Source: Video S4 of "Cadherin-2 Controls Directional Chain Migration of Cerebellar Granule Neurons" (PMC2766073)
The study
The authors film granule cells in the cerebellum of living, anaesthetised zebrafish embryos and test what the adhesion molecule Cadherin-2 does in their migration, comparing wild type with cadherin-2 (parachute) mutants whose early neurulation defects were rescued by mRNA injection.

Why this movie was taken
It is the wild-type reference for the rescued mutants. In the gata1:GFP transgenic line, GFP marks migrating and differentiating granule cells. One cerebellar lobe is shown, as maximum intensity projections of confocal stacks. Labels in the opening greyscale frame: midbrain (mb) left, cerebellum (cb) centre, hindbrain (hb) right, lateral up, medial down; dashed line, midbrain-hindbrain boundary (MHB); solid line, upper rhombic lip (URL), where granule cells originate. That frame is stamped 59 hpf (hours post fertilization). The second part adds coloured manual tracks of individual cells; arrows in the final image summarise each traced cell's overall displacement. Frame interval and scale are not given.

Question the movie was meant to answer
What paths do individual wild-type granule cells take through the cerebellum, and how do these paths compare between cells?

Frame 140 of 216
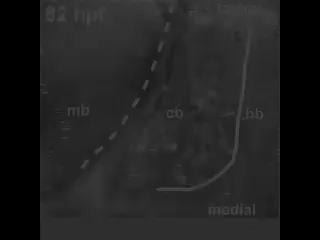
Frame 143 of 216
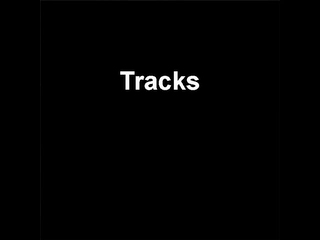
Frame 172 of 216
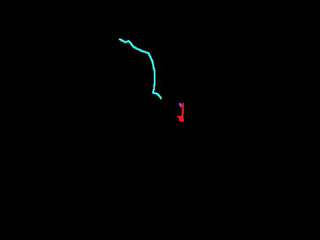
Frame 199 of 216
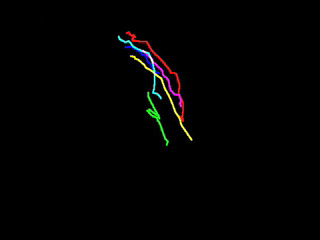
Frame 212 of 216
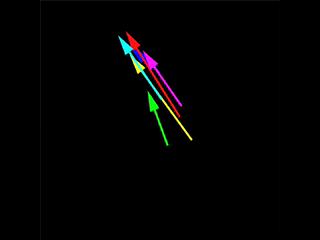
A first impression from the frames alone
A stalled granule cell leaves as a second track begins where it arrives, and the two then run side by side. Seen: one track jitters in place until about frame 170. By 172 it has run straight laterally to almost the point where a second track has just begun. By 176 to 182 both advance as near-parallel paths at similar rates. Inference: contact between neighbours may help start a run as well as align it, so pairs or small chains could launch together. Cadherin-2 could support such contact, but this is not tested. The second track may start there only because that cell became traceable then.

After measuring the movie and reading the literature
Stalled granule cell leaves overlapping a second one
One young cerebellar neuron that sat still for about two hours set off just as a second traced neuron appeared on top of it, but it had already been touching a different neighbour while stalled, so this single case does not show that meeting a partner starts a run.

What cannot be tested comes first. This is a compressed maximum projection, so true contact in depth, and whether the second cell existed before its track, need the 3D stacks. The event is one stalled cell of six traced, in one movie.

The reader's description holds. The red granule cell wanders within about 5 px near the rhombic lip until frame 169, then moves laterally from y 117 to 101 by frame 173. A magenta track begins at 171, about 3 px away, and the two run 6-11 px apart to frame 182. Red leaves its jitter range one frame before magenta appears, too small a lead in hand-clicked tracks to weigh much.

I matched the tracks to the raw GFP part. One alignment stands out, track frame minus 120 (contrast 2.2 against 0.03 +/- 0.17), and it agrees with the stage stamps and Fig 3D. Red was not alone while stalled. In 6 of 6 raw frames from 45 to 50 GFP bridges red and a brighter neighbour; by 52-53 the gap is dark. So red set off while parting from one neighbour and overlapping another. At a stricter threshold the dim red cell does separate at raw 47-49. Contact is also the usual state: 80 of 92 traced positions lie in blobs larger than one cell. Contact alone therefore did not end this stall, although contact with one particular cell might have.

The pair first fills 79-99 px, against 138 px for red with its earlier neighbour, and the tips are 1-1.5 um apart. They overlap in depth, or red divided, or the clicks are imprecise. I saw no rounding, and no hidden cell before frame 171.

The departure lasts about one published step of 45-60 min. About 20% of it is shared with the whole field. Green also jumps at 169-170, 23-39 px away, with no new track beside it. I found no solitary launch to compare with.

The paper plots this pair as touching dots at 67 hpf (Fig 3D), reports alternating rest and movement, and already describes paused cells resuming after contact with a chain (Fig 5M-P, Video S9), which I saw at S9 frames 112-128. That published case favours contact-started migration in general, but not from this event.

Judgement: ordinary stop-and-go migration with selective tracing about 70%, contact-started run 15%, division 12%, shift 3%. The observation is real; the launch-by-contact reading is not supported by it.

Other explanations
(1) A new partner's contact starts the run (about 15%). For: the coincidence; the paper's own S9 case. Against: projected contact with another cell throughout raw 45-50; red moves one frame earlier; green also jumps 15.9 px at 169-170, 23-39 px away, with no new track beside it. Not excluded: contact with this particular cell could matter. Yellow is not a solitary-launch control: 16 of 16 of its positions are in multi-cell blobs, so no solitary launch was available to test.
(2) Division of red or its neighbour (about 12%). For: two bodies become three at raw 50-51 with area 138 to 138 and signal 5670 to 5610; GFP starts shortly before cells become post-mitotic. Against: no rounding seen; overlap in depth looks the same, since a maximum projection does not add signal.
(3) Tissue or stage shift (about 3% as the main cause). It supplies about 20% of the departure, but cannot supply the rest.

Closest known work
Nearest: PMC2766073 (source paper, opened): same pair in Fig 3D/L; paused cell resumes after contact with a chain in Fig 5M-P. Different: there an isolated WT donor cell in a mutant host is reached by a chain. Left as new: only the frame-level timing of one pair, which has no demonstrated meaning.
PMC3367809 (passages opened): model of neural crest chains; contact and directional bias maintain chains; not about launch.
PMC5754045 (passages opened): earlier neurons from the same lip; activity sets speed; no paired launch in the passages read.
PMC12140228: search abstract only, not opened.

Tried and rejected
First registration script returned nothing; unscaled registration was weak (1.2); allowing scale gave a sharp peak. Phase correlation on stripe artefacts was unreliable. Frame-to-frame shift first looked negligible; summed over the departure it is about 20% and is now reported. Yellow as a solitary launcher was dropped. Threshold 28 splits red from its neighbour at raw 47-49; blobs merging with the cell mass (raw 43-44, 55, 58-59 at some thresholds) were treated with caution. The S9 overlay extraction mixes replayed tracks. One spurious red point at frame 183 was removed.

